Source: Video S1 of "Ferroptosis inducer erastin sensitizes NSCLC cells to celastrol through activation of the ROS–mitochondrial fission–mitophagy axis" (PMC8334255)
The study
The authors treat human non-small-cell lung cancer cell lines with two compounds, erastin (which blocks cystine uptake) and celastrol (a plant triterpene), alone or together, and test how the cells respond in culture and in mouse xenografts.

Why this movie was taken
It belongs to a set of four on the shape of HCC827 cells; the others show cells given erastin, celastrol or both. The caption of this one names no drug, so it is taken to be the untreated control. The method appears to be quantitative holographic phase microscopy, as in the matching figure; no fluorescent marker is mentioned. The single panel is a tilted, three-dimensional-looking view of the culture surface. Colour codes cell height, from black (0 µm) through red to white (24 µm), as on the vertical bar; the horizontal bar is 200 µm. There are 37 frames. No clock is printed and the frame interval is not given; treatments in the matching figure lasted 24 h.

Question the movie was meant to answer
What do HCC827 cells look like over time without drug, in shape, height and number, as a reference for the treated cultures?

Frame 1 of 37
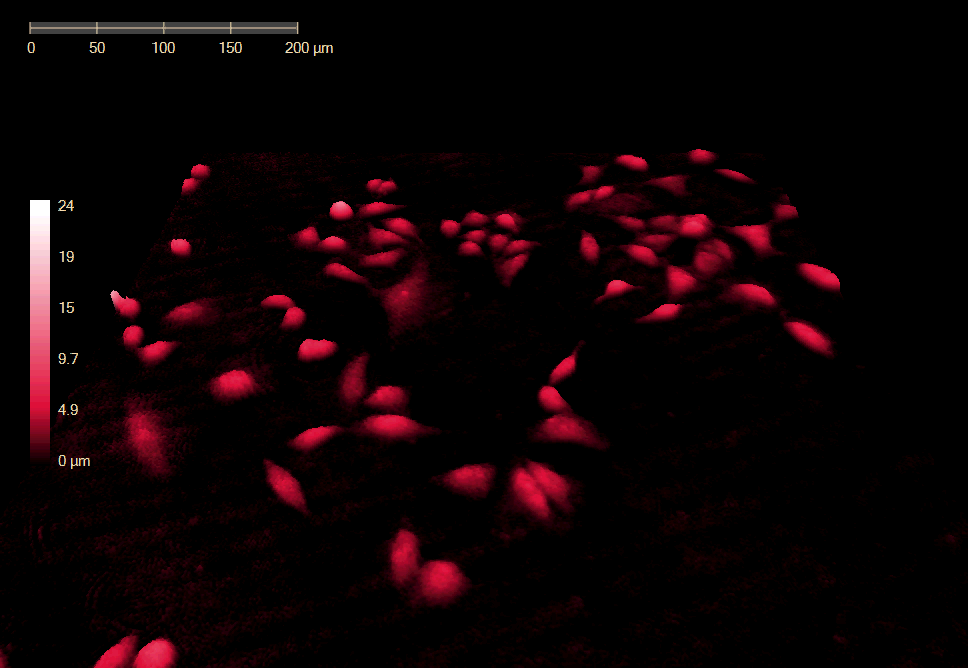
These are HCC827 cells, a human lung adenocarcinoma line known from other work to carry an activating EGFR exon 19 deletion (PMC4363657) that drives growth and survival. Each cell grips the culture surface through integrin adhesions, while its actin cytoskeleton spreads it and pulls it forward; to divide, it loosens its grip, rounds up and grows taller. Cystine uptake through system xc⁻ supplies glutathione, which restrains oxidative damage. Erastin blocks that supply in the sister cultures, and celastrol adds a second stress. This presumed drug-free culture shows how shape, height and number change without either. Height here is inferred from the phase delay of light, so dense cell contents can also raise it.

At the start the population is attached and sub-confluent, with loose clusters, pairs and much open surface. Most cells are spindle-shaped or oval with tapered ends and peak at roughly 4–7 µm, as expected of adherent, probably motile cells. A few are spread so thin that their edges fade into the background, including a broad one beside a cluster. One compact cell near that cluster reaches about 13 µm, possibly preparing to divide, though weak attachment or early death would look similar. Touching pairs may be recent sisters or chance neighbours. I see no widespread rounding or fragmentation that would suggest stress.

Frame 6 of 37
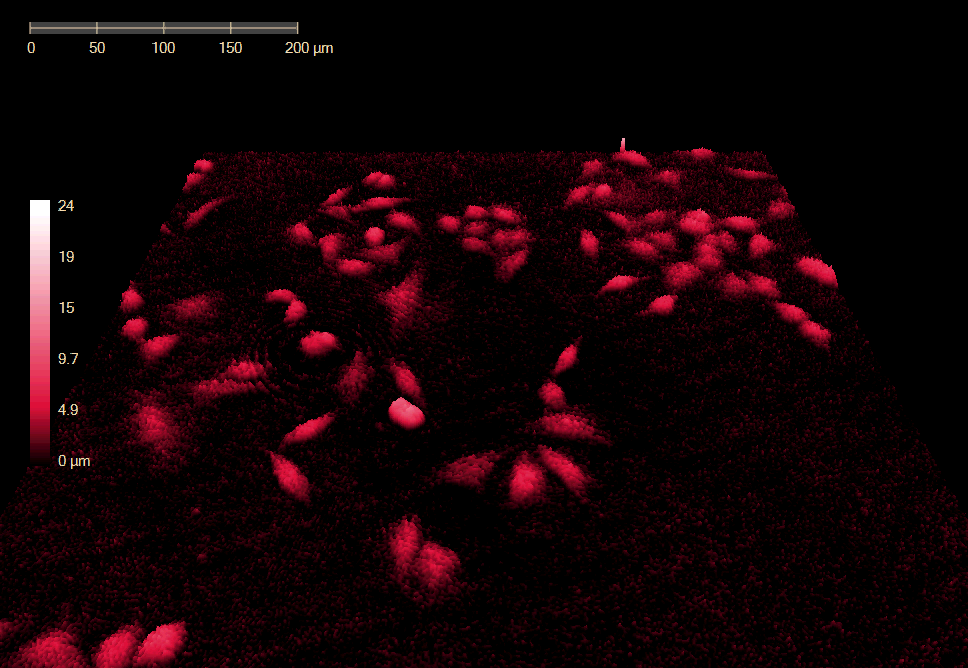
The culture is proliferating: several cells complete division within these five frames, as expected if EGFR signalling keeps driving the cell cycle. The clearest is an isolated oval cell left of the central group, which grows tall and two-lobed, then becomes two separate cells that flatten and elongate side by side. Probably a contractile actomyosin ring pinched it in two, and the daughters rebuilt adhesions and spread. A cell at the lower edge of the right-hand cluster likewise gives two compact cells that flatten, and the spindle below it becomes a touching pair. The tall cell noted at the start has apparently given way to two lower cells, favouring division over death.

The central spindle cell now loses its long tapered process and rounds up to well above its neighbours. It is probably entering mitosis, when cortical tension rises and adhesions loosen, though detachment remains possible until it divides. The grainier surfaces now are measurement noise, not blebbing.

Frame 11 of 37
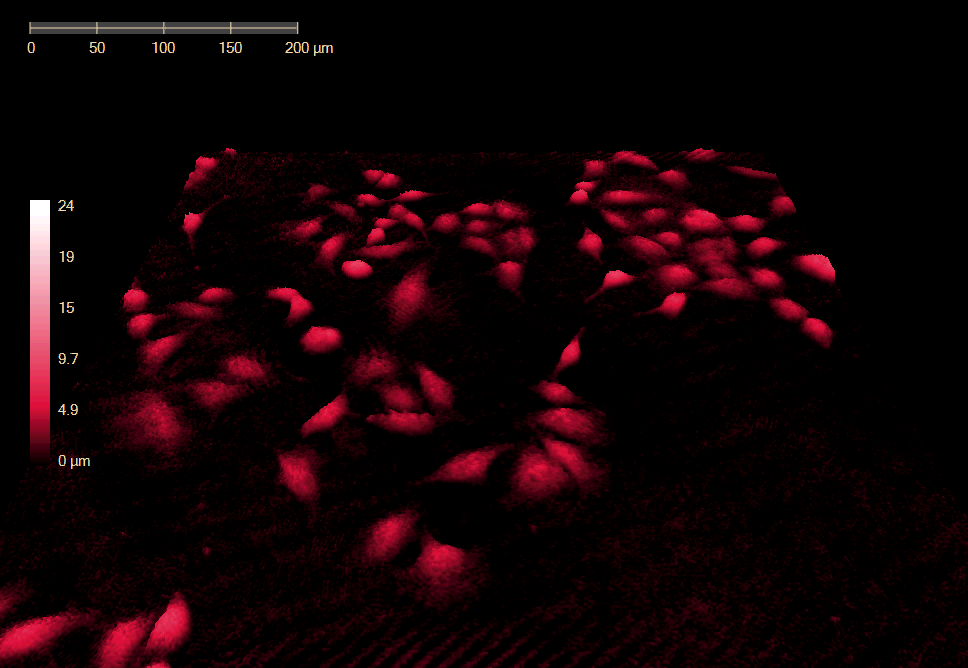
The rounded central cell was in mitosis: it has split into two low daughters beside its older neighbour, which settles the doubt about detachment. Both were already flattened and elongating one frame after the tall stage, so in this cell rounding, cleavage and respreading fit within about one frame interval. The daughters stay close, and together with that neighbour they now form a small group, which shows how division can build clusters in place. The upper-left cluster also turns over: several of its cells stand tall in turn, the last a sphere one frame ago that is now replaced by what look like two lower cells. Another cell, at that cluster's lower edge, has just changed from spread to compact and taller, probably entering mitosis; loosened attachment is the alternative.

Elsewhere the cells keep remodelling their adhesions. The touching pair in the foreground separates, and two cells at the front of the right-hand cluster draw out thin tails, either trailing processes still stuck to the surface or exploratory ones. By contrast, a second isolated oval body, between the first divided pair and the centre, stays compact throughout. It often carries two height peaks, so it may be two sisters still pressed together rather than one cell that is resting. I see no clear cell death.

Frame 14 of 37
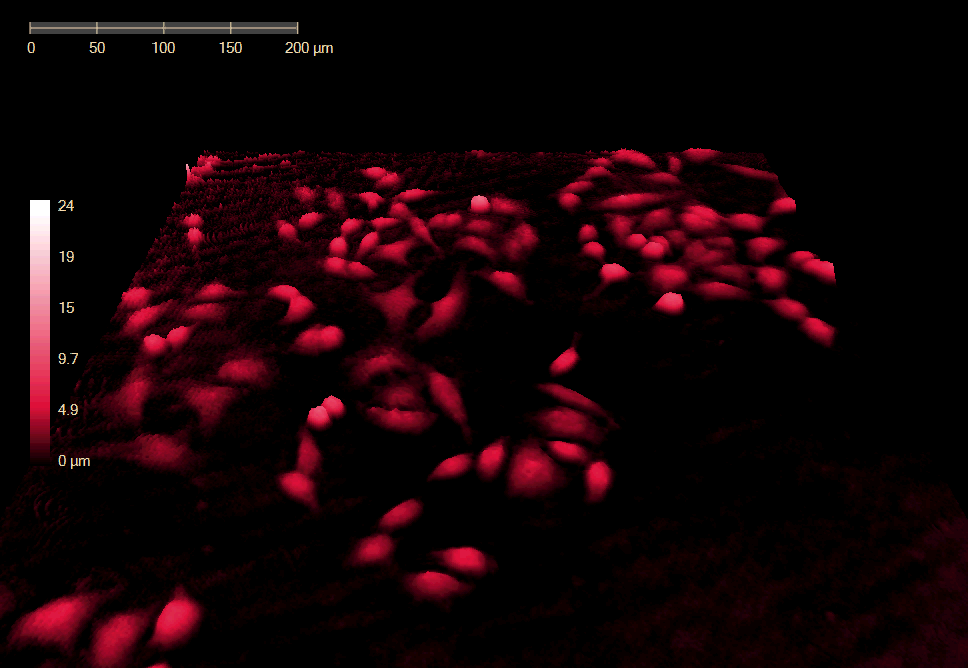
The population goes through a burst of divisions, so this presumed control is growing strongly and its number rises in several clusters at once. The compact cell flagged at the upper-left cluster was mitotic: it is a pair one frame later. Two foreground spindle cells round into spheres roughly 11 µm high, then each is replaced by two low, respread cells a frame later. The two cells below them give two pairs as well, and a spindle cell left of centre is now a tall doublet, probably just cleaved.

Both broad, thin cells have also been replaced by pairs, so wide spreading did not mean they had left the cycle. Having so many divisions together hints at partial synchrony, perhaps from plating. A longer gap between frames would look the same, and the cells also shift somewhat further than usual across the middle of this interval, so I lean no further. The compact oval body left of centre now lengthens and shows two lobes with a shallow waist, which fits two cells beginning to move apart. I see no clear cell death.

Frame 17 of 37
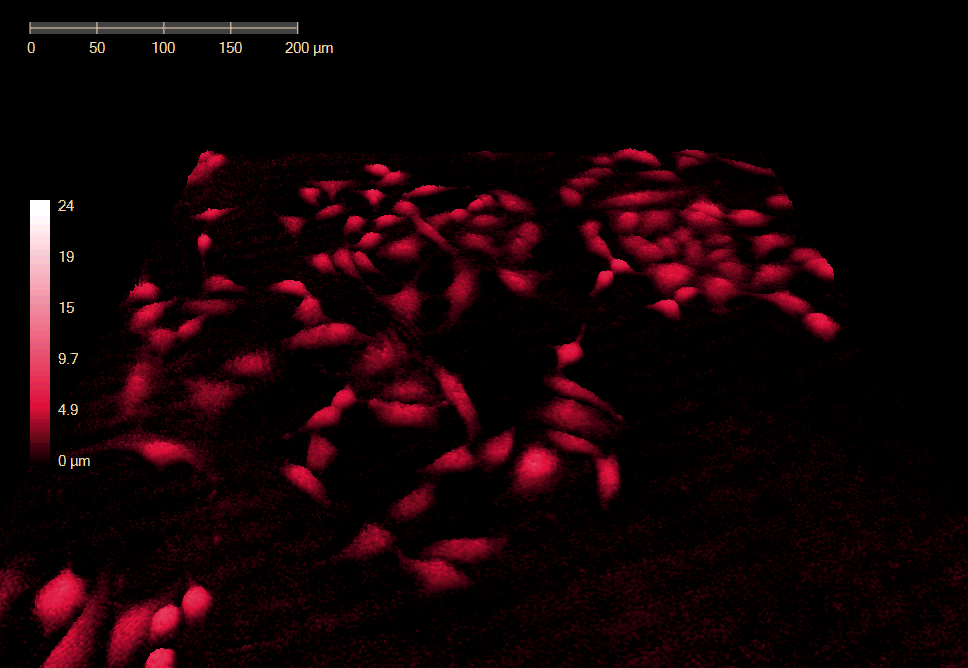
The population keeps dividing at the cluster edges and inside them, and the daughters now show how slowly a cell can regain its grip. The tall doublet left of centre was indeed two freshly cleaved cells: they sink and lengthen over three frames into low, tapered sisters still touching end to end, probably as new integrin adhesions let actin spread them. The earlier central daughters did this within one frame, so the pace of respreading varies between cells.

Two tall cells at the front of the right-hand cluster also divide, one a frame before the other, as does one in the upper central cluster. In the left foreground, a cell rounds up and splits into two compact daughters.

The two-lobed oval body stretches along its length, and in these frames its two height peaks become hard to tell apart. It never rounds up, so it is more likely two old sisters spreading end to end than a cell in cleavage, though a single spindle remains possible. The broad central cell is drawing in and thickening, perhaps before mitosis. I see no clear cell death.

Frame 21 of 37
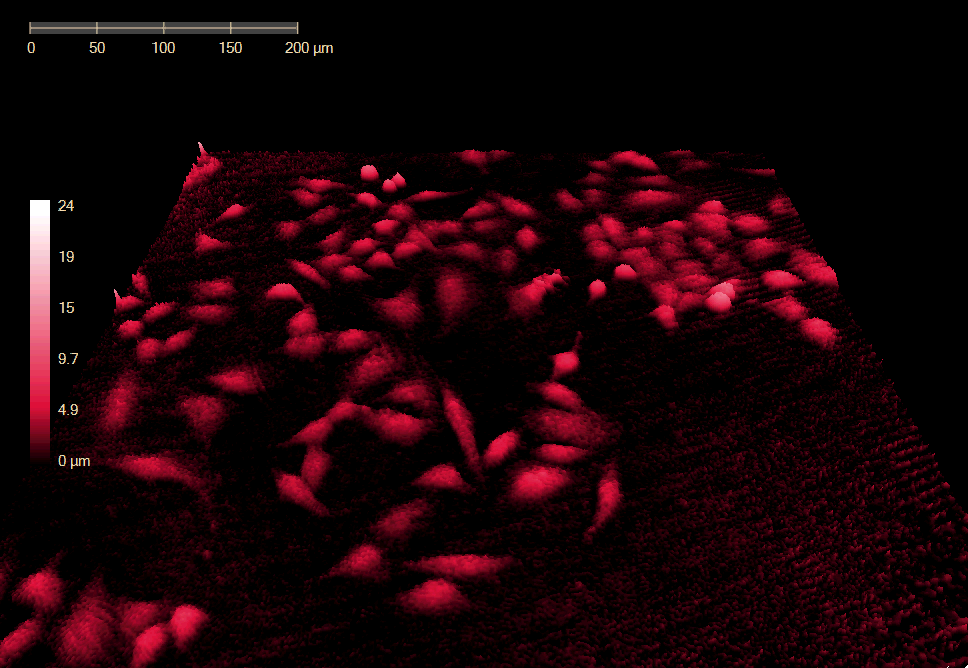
Proliferation continues, but the culture now also holds its first candidate for a dying cell. Between the central and right-hand clusters, a smooth, low cell suddenly carries a knobbly, jagged mass that persists for three frames. That could be apoptosis, with actomyosin contraction pushing out blebs, and an occasional death is expected even in healthy cultures. Debris or a dead cell's remains landing on a living cell would look similar, and is favoured by the mass appearing whole within one frame while the smooth cell keeps its body.

Division still far outweighs this possible loss. In the left foreground, a tall doublet becomes two lower, tapering cells. At the back of the right-hand cluster, a tall cell gives two lower ones while a neighbour that had hardly risen is caught as a tall pair in the same frame. A fresh pair now stands at that cluster's front, so crowding has not stopped the cycle. Two cells at the left margin rise together and are followed by about four low ones, though height is unreliable at the field edge.

The stretched oval body left of centre resolves into two low cells joined end to end, without ever rounding, so it had been a pair of cells. The broad central cell has lengthened without dividing, which weakens my guess that it was nearing mitosis.

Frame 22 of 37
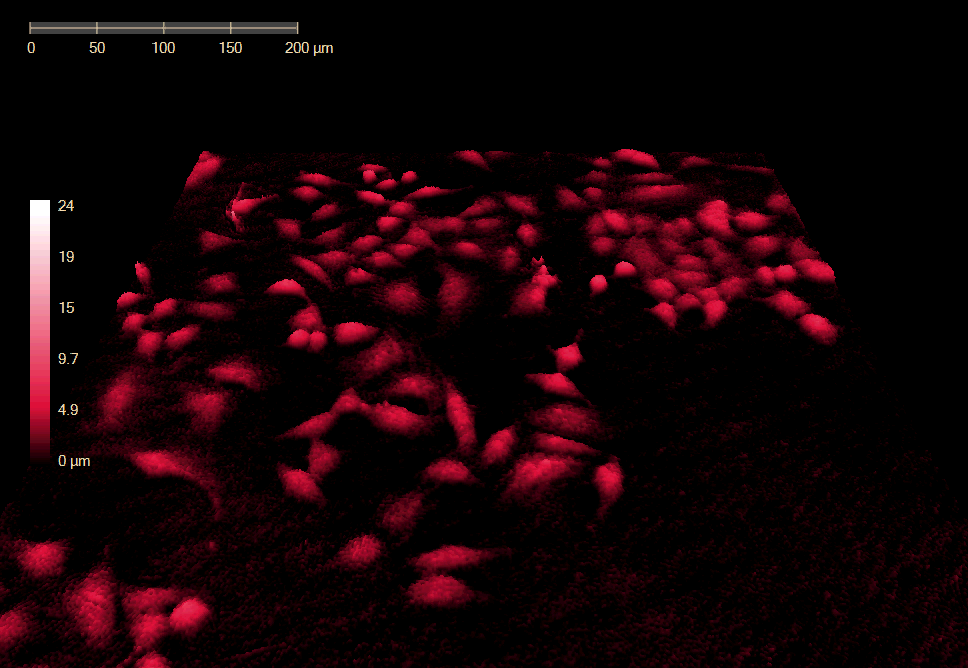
Divisions continue, and one of them shows that a cell need not look tall beforehand to be caught dividing. Left of centre, the low, broad cell at the foot of a short chain is replaced by two small, rounded cells pressed together. They are most likely newly cleaved sisters whose mitotic rounding fell between frames. At the outer edge of the right-hand cluster, a single oval cell likewise gives way to two compact ones. The tall pair at that cluster's front has already sunk into lower cells, consistent with daughters rebuilding adhesions and spreading. Their faster settling again shows that the pace varies.

The knobbly mass between the clusters persists beside its smooth cell, now narrower and more upright, so death is still unproven. A second jagged fringe appears abruptly on a spindle cell in the upper-left region. Blebbing or retracting membrane could produce it, but so could debris or a phase-reconstruction error. These two candidates remain few beside the divisions.

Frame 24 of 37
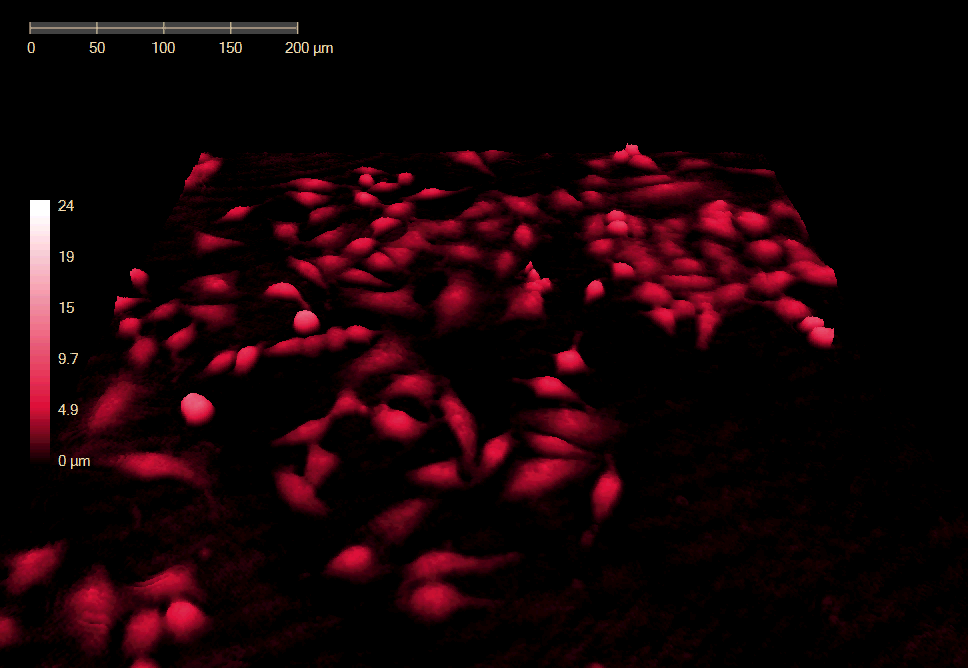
The population is dividing briskly left of centre, where related cells divide almost together. A low cell draws up into a tall dome, then becomes two elongated cells by the next frame, and a broad, thin cell nearby becomes a smooth sphere in that same frame. Both are daughters of the isolated cell whose cleavage opened the movie, so one full cycle takes about 22 frames in this lineage, and the sisters reach mitosis within about a frame of each other. At the foot of the chain, the oval partner of the cell that cleaved a frame earlier now cleaves into two rounded sisters, which sink next to the earlier pair, now spread; two divisions have built a row of four. The chain's upper cell has also become a smooth sphere. Both spheres stand roughly 11 µm high and are probably in mitosis, with cortical actomyosin tension and osmotic pressure rounding them, but they have yet to divide. Sister cells often share cycle length in other cancer lines (PMC6299096).

In the right-hand cluster, a tall cell toward the back and another at the outer edge each become a doublet, so dense neighbours still do not block division.

The upper-left spindle cell loses its jagged fringe within one frame and looks intact, so I withdraw it as a death candidate; debris or a reconstruction error is likelier. The knobbly mass between clusters persists, still unresolved.

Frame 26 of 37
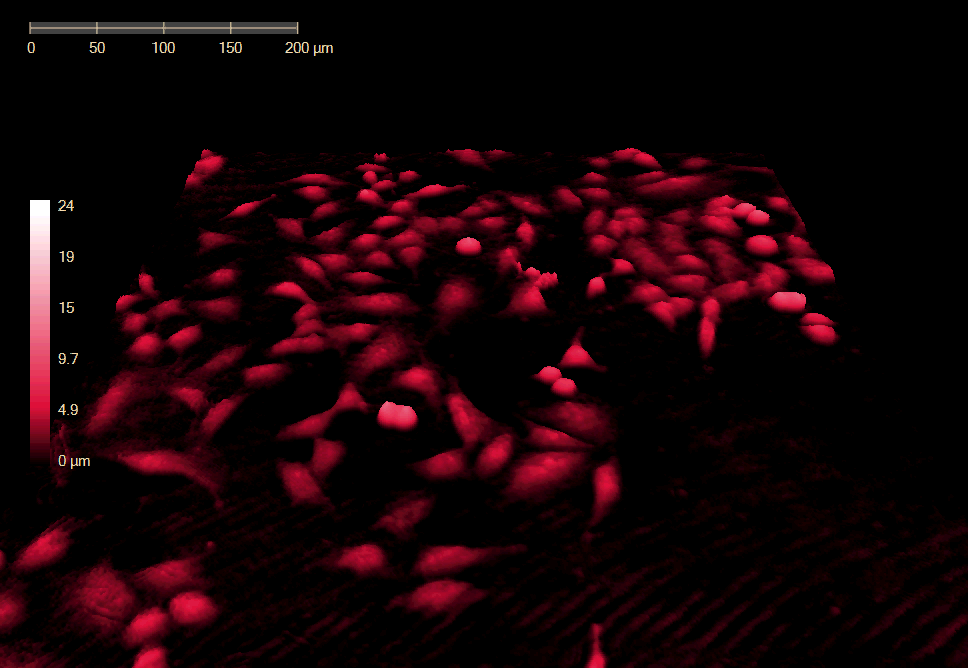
The population completes the divisions it had begun: both smooth spheres left of centre were mitotic. The chain's upper cell becomes two small rounded sisters that flatten a frame later, while the broad, thin cell gives two daughters already low in the first frame after rounding, again showing that respreading pace varies. Nearby, the two elongated sisters from the earlier dome drift apart, so daughters can disperse as they regain traction.

New mitoses follow. A cell in the central ring goes from only slightly thickened to a tall, joined doublet in one frame, probably during or just after cleavage. To its right, an oval cell rounds up and then yields two compact daughters. At the back of the right-hand cluster, a tall cell also becomes a doublet. Other cells have just risen, including one in the upper central cluster, and are probably entering mitosis.

The knobbly mass is now lower and broader, but the smooth cell beside it remains intact, so death is unproven.

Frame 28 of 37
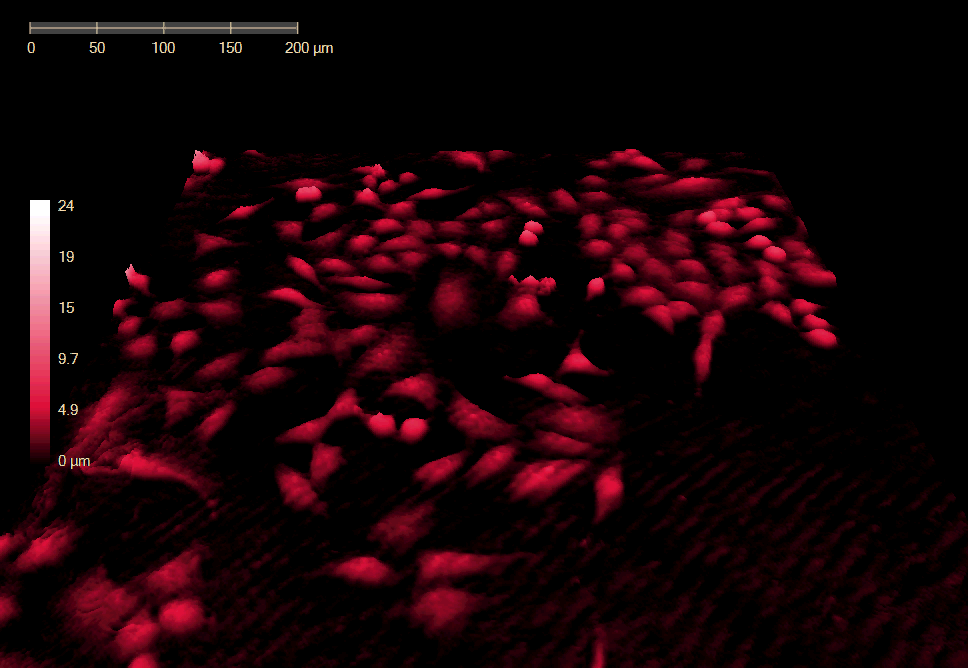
The population finishes the mitoses it had under way and starts others, and the newest daughters differ in how soon they regain their grip. In the central ring, the tall doublet separates into two spheres, as expected when a contractile ring finishes furrowing. They sink somewhat and move slightly apart but are still rounded two frames later, so cortical tension probably stays high while adhesions rebuild. The compact sisters to their right, by contrast, flatten and lengthen within one frame.

Beside the gap between the upper central and right-hand clusters, an upright cell rounds up, then becomes a doublet one frame later. Several tall cells in the right-hand cluster also give way to pairs, so crowding still does not arrest division. The tall cell in the upper central cluster is replaced by low cells, which supports mitosis, although its cleavage was not captured. Toward the back left, a low cell has just risen, probably entering mitosis.

The knobbly mass persists above its intact smooth neighbour, so death remains unproven.

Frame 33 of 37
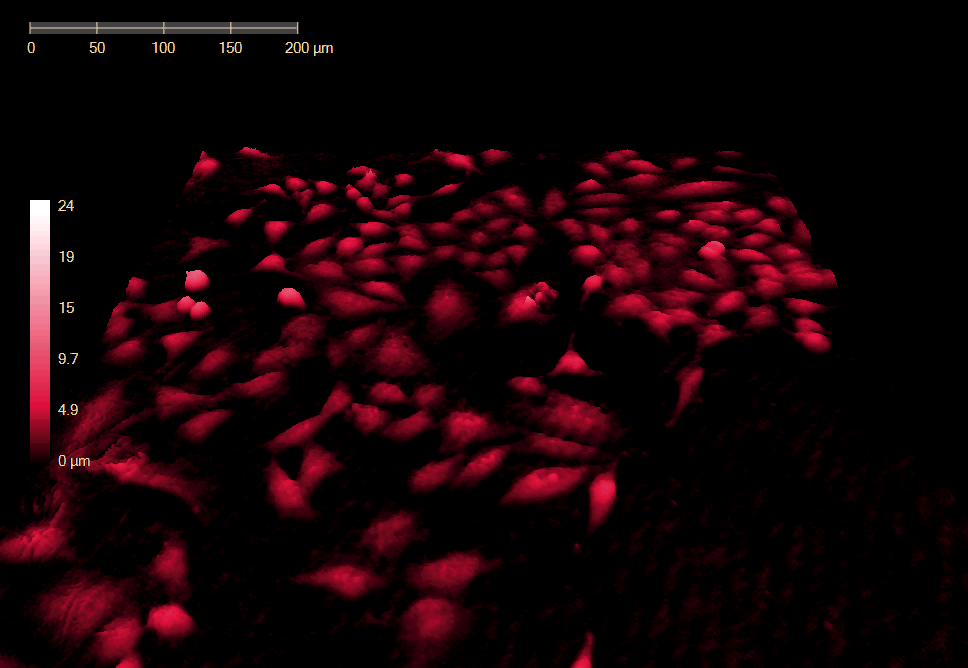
The population keeps cycling, and the upper central cluster now divides in a clear local burst. In one frame a sphere, a steeply peaked cell, a doublet and a tall cell beside the knobbly mass stand up together there, and by the next frame all four are pairs of lower cells, so this crowded region is still growing. In the central ring, the two rounded sisters flatten by the next frame, while the low cell just above them rounds into a tall sphere, cleaves into two compact daughters a frame later and then sinks into the sheet. It is the sister of the cell that formed the ring's doublet, both born in the central division early in the movie, so these sisters complete their cycles about three frames apart. The risen cell toward the back left was mitotic too: it becomes a rounded pair, then lower cells.

After about two quieter frames, two cells at the left rise abruptly, one of them beside a small rounded pair that is probably newly cleaved sisters. One cell inside the right-hand cluster also rises. These risen cells have not yet divided.

The elongated cell at the front of the right-hand cluster moves into open space, its link to the neighbours thinning to a faint tail, as expected when a migrating cell releases its rear adhesions.

The knobbly mass curls into a compact clump beside its smooth cell, which persists, so death stays unproven and debris remains plausible.

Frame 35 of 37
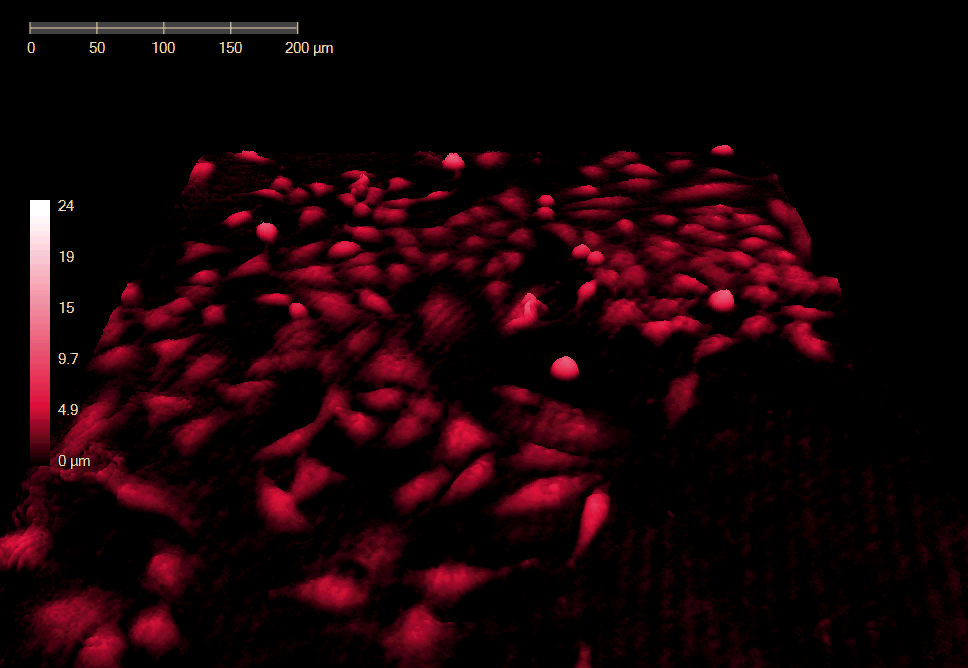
The population enters another group of mitoses, and one shows plainly how a cell gives up its spread shape. In the gap below the knobbly mass, an isolated cell stays tented between tapered processes, then within one frame has lost them and become a smooth sphere roughly 11 µm high. It probably dismantled its adhesions while cortical actomyosin tightened, though it has not yet divided. Comparable tall cells appear at the front of the right-hand cluster, in the upper-left region and toward the back.

Two cells bordering the gap beside the right-hand cluster rise and become compact doublets a frame later. At the left, one of the risen cells was mitotic: it yields two sisters, one already flattened while the other is still round, so respreading pace can differ even between sisters. The other risen cell and the rounded pair beside it give way to low cells.

The knobbly clump is now an upright ridge on a narrower neighbouring cell. That could be shrinkage or attached debris; death remains unproven.

